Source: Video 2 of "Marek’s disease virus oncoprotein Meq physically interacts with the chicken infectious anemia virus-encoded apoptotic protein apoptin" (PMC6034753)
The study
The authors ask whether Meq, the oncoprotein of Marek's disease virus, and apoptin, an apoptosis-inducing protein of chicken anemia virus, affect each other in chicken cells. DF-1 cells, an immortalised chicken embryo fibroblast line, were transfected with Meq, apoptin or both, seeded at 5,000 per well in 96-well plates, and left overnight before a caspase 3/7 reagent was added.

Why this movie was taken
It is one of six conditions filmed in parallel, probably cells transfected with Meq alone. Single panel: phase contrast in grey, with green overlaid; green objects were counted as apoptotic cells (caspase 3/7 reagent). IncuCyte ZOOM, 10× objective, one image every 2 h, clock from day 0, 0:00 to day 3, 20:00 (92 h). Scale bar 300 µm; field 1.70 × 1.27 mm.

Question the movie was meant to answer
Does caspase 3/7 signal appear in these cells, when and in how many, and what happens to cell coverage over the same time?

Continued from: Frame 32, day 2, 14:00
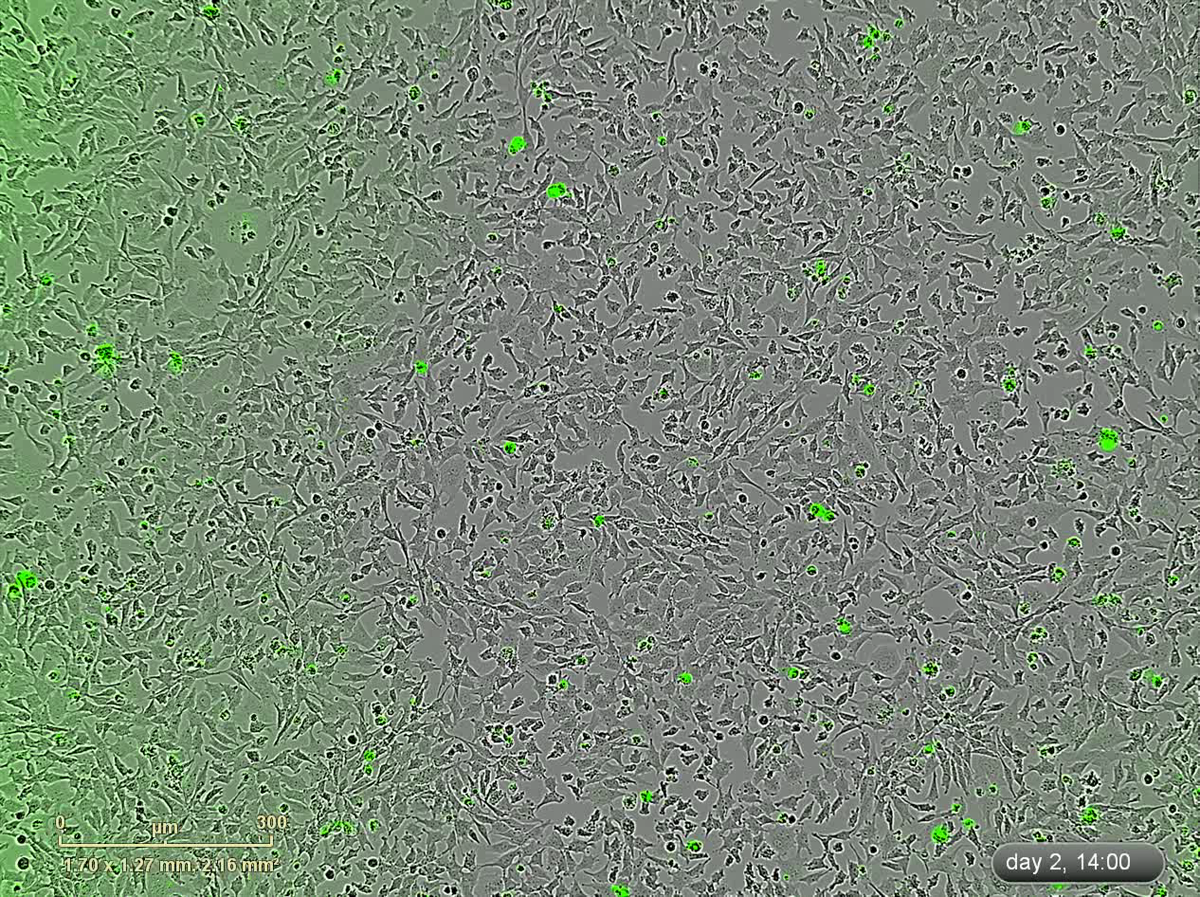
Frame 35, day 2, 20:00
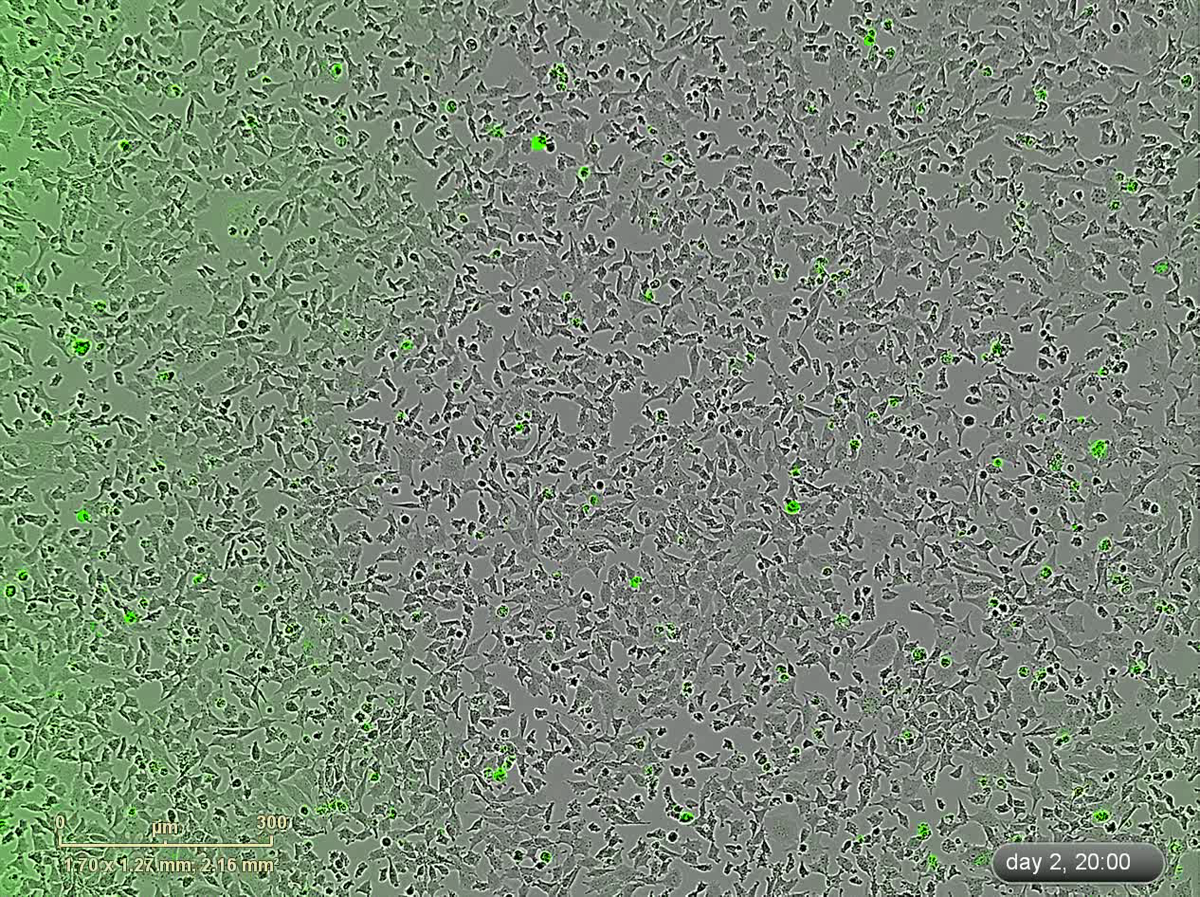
The fibroblasts are now clearly retracting across the whole sheet, and the loss of spread area continues through successive images. Many spindles and polygons have become short, stubby or compact, and bundles on the right that were still elongated 4 h earlier have shortened. Many separate cells remain, so coverage falls largely because each occupies less plastic, although some may detach. Day 0's retraction largely reversed within 2 h, so persistence here makes a brief disturbance less likely. Bare plastic also reopens in the parallel negative-control well, which shows almost no caspase signal, so neither Meq nor the caspase reagent is needed; depleted nutrients or acidified medium, weakening adhesion in a crowded well, is a better guess. One very broad, flat cell stays spread among shrinking neighbours, so cells differ in sensitivity.

Caspase 3/7 signal does not rise with the retraction: roughly 70 bodies are positive, down from about 80, with fewer strong ones. The large body on the right holds its place but turns from solid to mottled, consistent with nuclear breakup, and the close pair separates, leaving one obvious positive. Most retracting cells are therefore stressed without detectable executioner caspase activity, at least so far.

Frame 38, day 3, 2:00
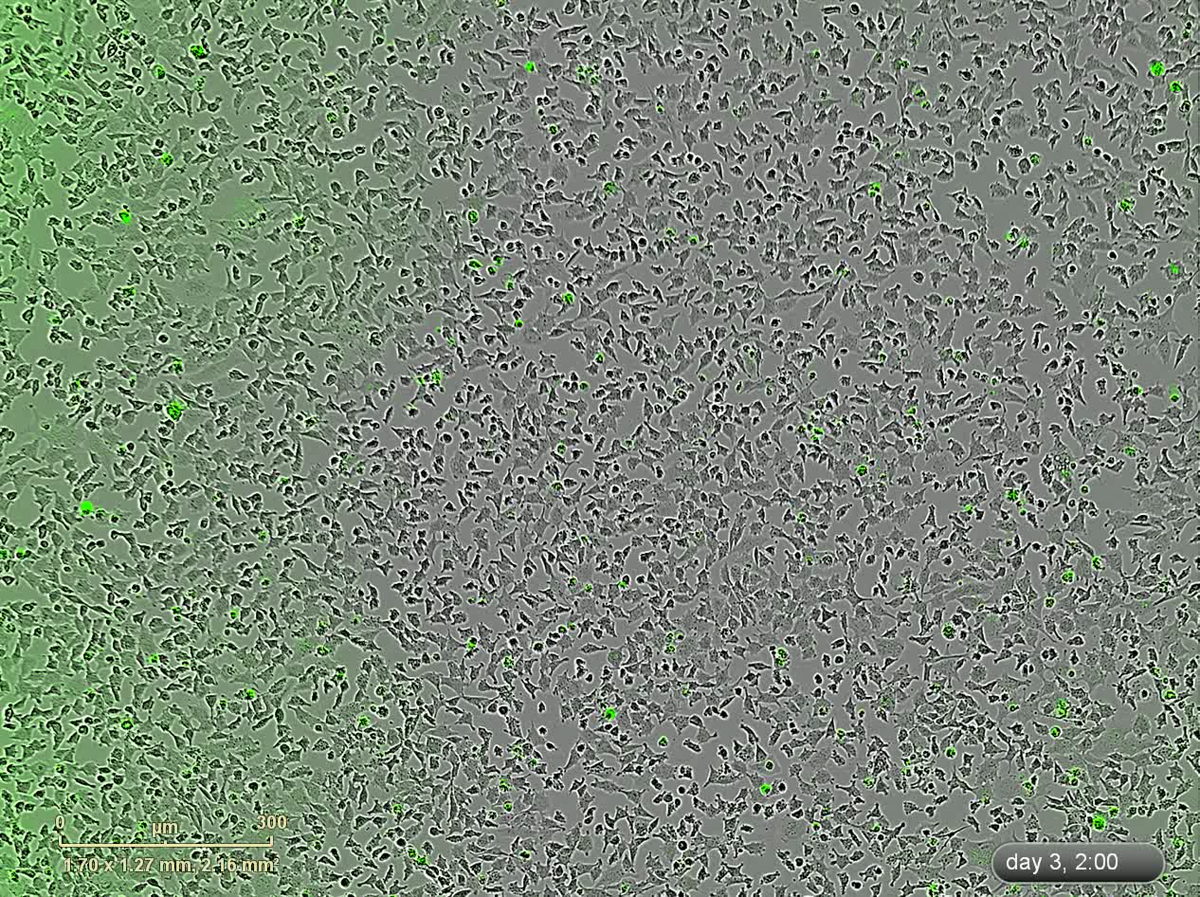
The fibroblasts continue to pull in and do not recover, so this is a sustained decline in spreading, unlike day 0's brief retraction. More spindles and polygons become stubby or rounded, neighbours separate, and bare plastic forms a nearly continuous network through the upper and central sheet. Many cells remain on the plastic, so mass detachment is not the main cause. Weakening adhesion under depleted or acidified medium is still my best guess, and a few broad, flat cells still resist.

Executioner caspase activity still does not follow this shape change: roughly 60 bodies are positive, few of them strong. In the last 2 h the dying bodies were shaken loose: only about a third can be refound within 30 µm, against about three quarters in earlier steps, while the attached sheet keeps its pattern. All five parallel wells with reagent show a similar drop in the same interval, so the plate was probably moved. The bright left-hand cluster, which had held its place, now lies about 140 µm away with much the same size and texture, so it was probably carried there. One round positive at the left nevertheless stays put and bright for all 6 h, whereas the large mottled body on the right fades to knobbly remains near its former place, consistent with late leakage. A lower-right positive enlarges and brightens over 4 h, then shrinks.

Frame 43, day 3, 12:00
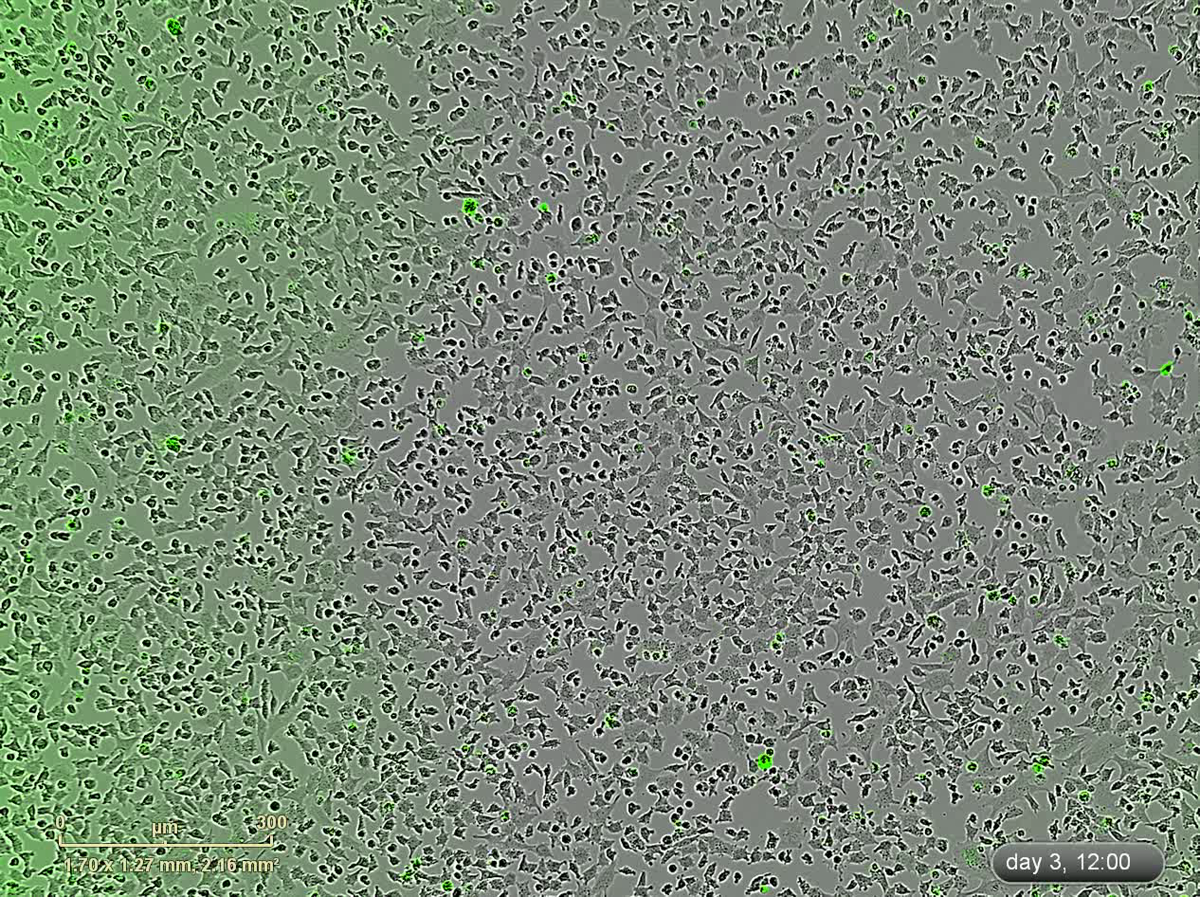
The fibroblasts keep losing spread area, but slowly now, with no sudden collapse. More cells are stubby or round and bare plastic separates more neighbours, yet many bodies remain attached and a few broad, flat cells still hold their shape. This fits gradually weakening adhesion in ageing medium, though the medium was not measured.

Apoptosis continues at a low level: roughly 45 bodies are caspase 3/7-positive, few strongly, the fewest since the culture became dense. The left-hand round positive fades over about 8 h to a dim remnant nearby, whereas the cluster above it stays positive for all 10 h and remains knobbly. Between them and the centre, another cluster turns bright within 2 h, stays so for about 2 h, then dims almost in place, consistent with breakup and dye leakage. Strong positives that appear late in the lower and upper centre show that death or drift still supplies new ones.

One broad, flat cell at the upper left keeps a faint, granular signal without rounding. No such patch is visible before the caspase signals began, nor in the parallel well without signal, so autofluorescence is unlikely. Small dark bodies lie in or on this cell, so it may have engulfed apoptotic fragments, as fibroblasts can (PMC5712531), or taken up dye itself.

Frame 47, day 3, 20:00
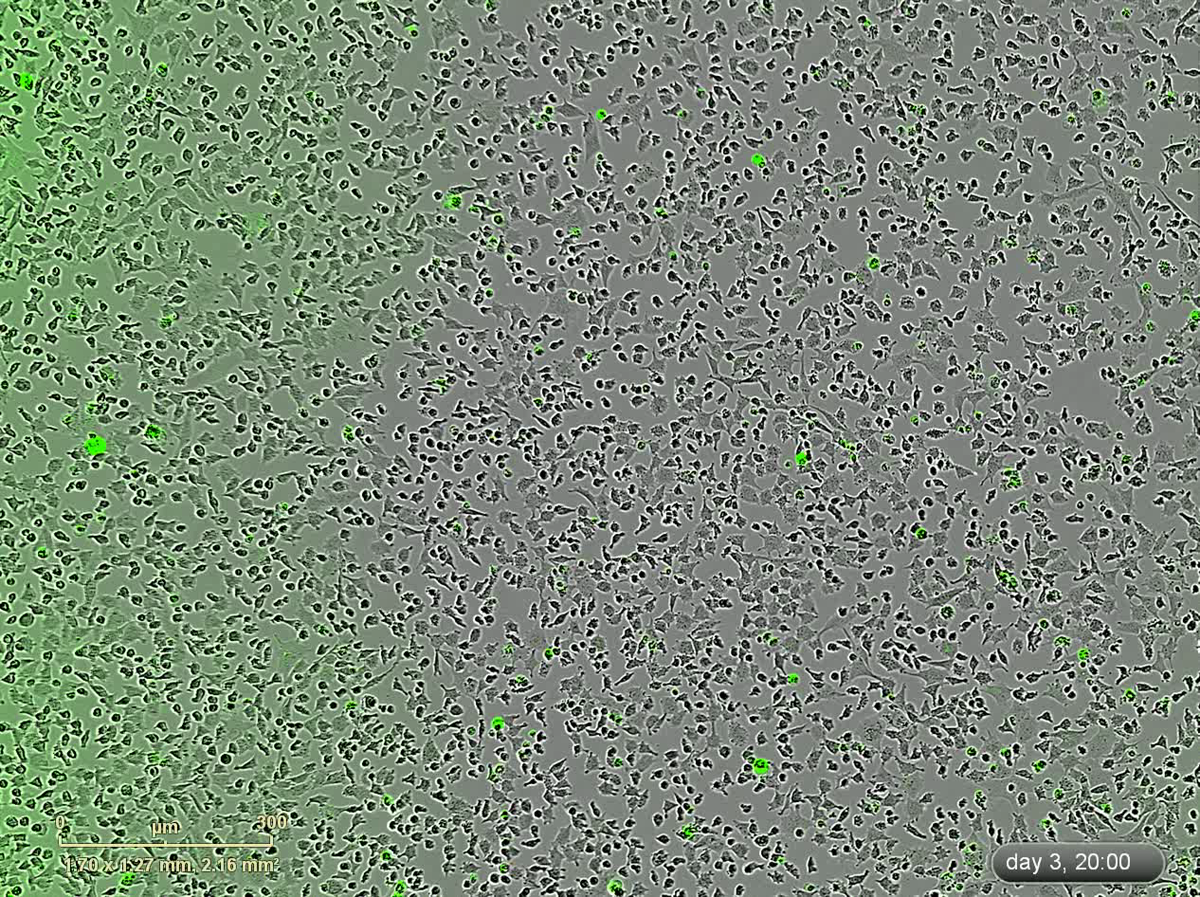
The fibroblasts end the recording still slowly losing spread area, while executioner caspase signal edges up again. More stubby and round cells separate from their neighbours, yet many remain attached and a few broad cells still resist, so failing adhesion still explains the decline better than mass detachment.

Caspase 3/7-positive bodies rise from about 45 to roughly 60 over these 8 h, a modest increase rather than a burst. It could reflect new deaths among starved cells, or corpses that persist longer: four fifths or more of the positives are refound in place from one image to the next. Signals last very different times. The knobbly left-hand cluster and a lower-centre body persist for all 8 h; the upper-centre cluster shrinks after about 4 h; on the right, a body brightens and dims within about 4 h, leaving a small positive nearby. A solid round positive appears beside the left-hand cluster in the last 2 h, probably through local activation. The broad cell at the upper left keeps its faint, granular signal without rounding, as expected if it holds engulfed fragments or dye rather than active caspases of its own.

Detected apoptosis therefore stays a minority state through growth and decline; Meq's contribution needs the parallel wells.

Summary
DF-1 fibroblasts hold area through adhesions and cytoskeletal tension; executioner caspases dismantle individual cells, and the DEVD-type dye reports that activity. At day 0, 0:00 the culture was sparse, with many compact cells. Attached cells spread and crawled until 14:00, then retracted at 16:00 as about a dozen positives appeared. The reagent very probably went in then: background brightened at that step in all five reagent wells but not in the negative control, which retracted too. The cells respread within 2 h. Coverage and cell number then rose strongly to day 1, 16:00, probably through proliferation, although no division could be followed, and the last gaps narrowed until about day 2, 8:00. Positives, scattered among healthy neighbours, reached 50-60 on day 1 and about 70-85 through day 2, 14:00, as new signals joined persistent ones. From then the fibroblasts shortened and rounded without recovering, and bare plastic reopened. Positives fell to 40-45 by day 3, 8:00-12:00, then rose to about 60 at 20:00, when many cells remained attached. Between day 3, 0:00 and 2:00 loose bodies were shifted in all five reagent wells, probably by plate handling. Ageing medium is a likely cause of the decline, but was not measured.

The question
The movie answers this partly. Caspase 3/7 signal does appear: about a dozen spots at day 0, 16:00, roughly 30 at day 1, 4:00, 50-60 at day 1, 16:00, and 70-85 from day 2, 0:00 to 14:00. It falls to 40-45 by day 3, 8:00-12:00 and ends near 60. Positives remain a few percent of cells once the culture is dense. Coverage rises until about day 2, 8:00, then declines from about day 2, 14:00. True onset is unknown, because images before 16:00 very probably lack reagent, and counts are standing bodies, not cumulative deaths. In single parallel fields, the Meq well holds about twice the positives of the reagent-only control and about as many as the apoptin well, which has fewer cells. The supplement reports lower apoptosis with Meq than with apoptin from 68 to 92 h; one field per well cannot test that.

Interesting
1. Late retraction and caspase signal part ways: cells round up as positives fall, and positives recover only slightly at the end. The negative-control well also retracts while showing almost no caspase signal, so Meq and reagent are not needed. This could be adhesion loss under metabolic stress, or caspase-independent death; spent reagent could also hide apoptosis. The mismatch is clear, its cause unknown. Test by refreshing medium or reagent, measuring pH and glucose, and adding a membrane-integrity dye with and without a caspase inhibitor.

2. Signal lasts from about 2 h to more than 20 h: one body stays positive for about 26-30 h, and a left-hand cluster for 20 h before the plate shift and probably 18 h after it. Long-lived corpses inflate each count, while bodies that fade in place are missed. I am fairly sure, because most bodies move only 10-20 µm per image. Test with 5-10 min imaging, a nuclear marker and propidium iodide.

3. A few very broad, flat cells resist retraction, and one carries faint, granular signal. Such patches appear only after 16:00 and never in the negative-control well, so they are probably engulfed apoptotic fragments or dye uptake, not autofluorescence. The flat cells may be senescent or polyploid, with stronger adhesion; their identity is a guess. Test with β-galactosidase, DNA content, Meq staining and a lysosome marker.

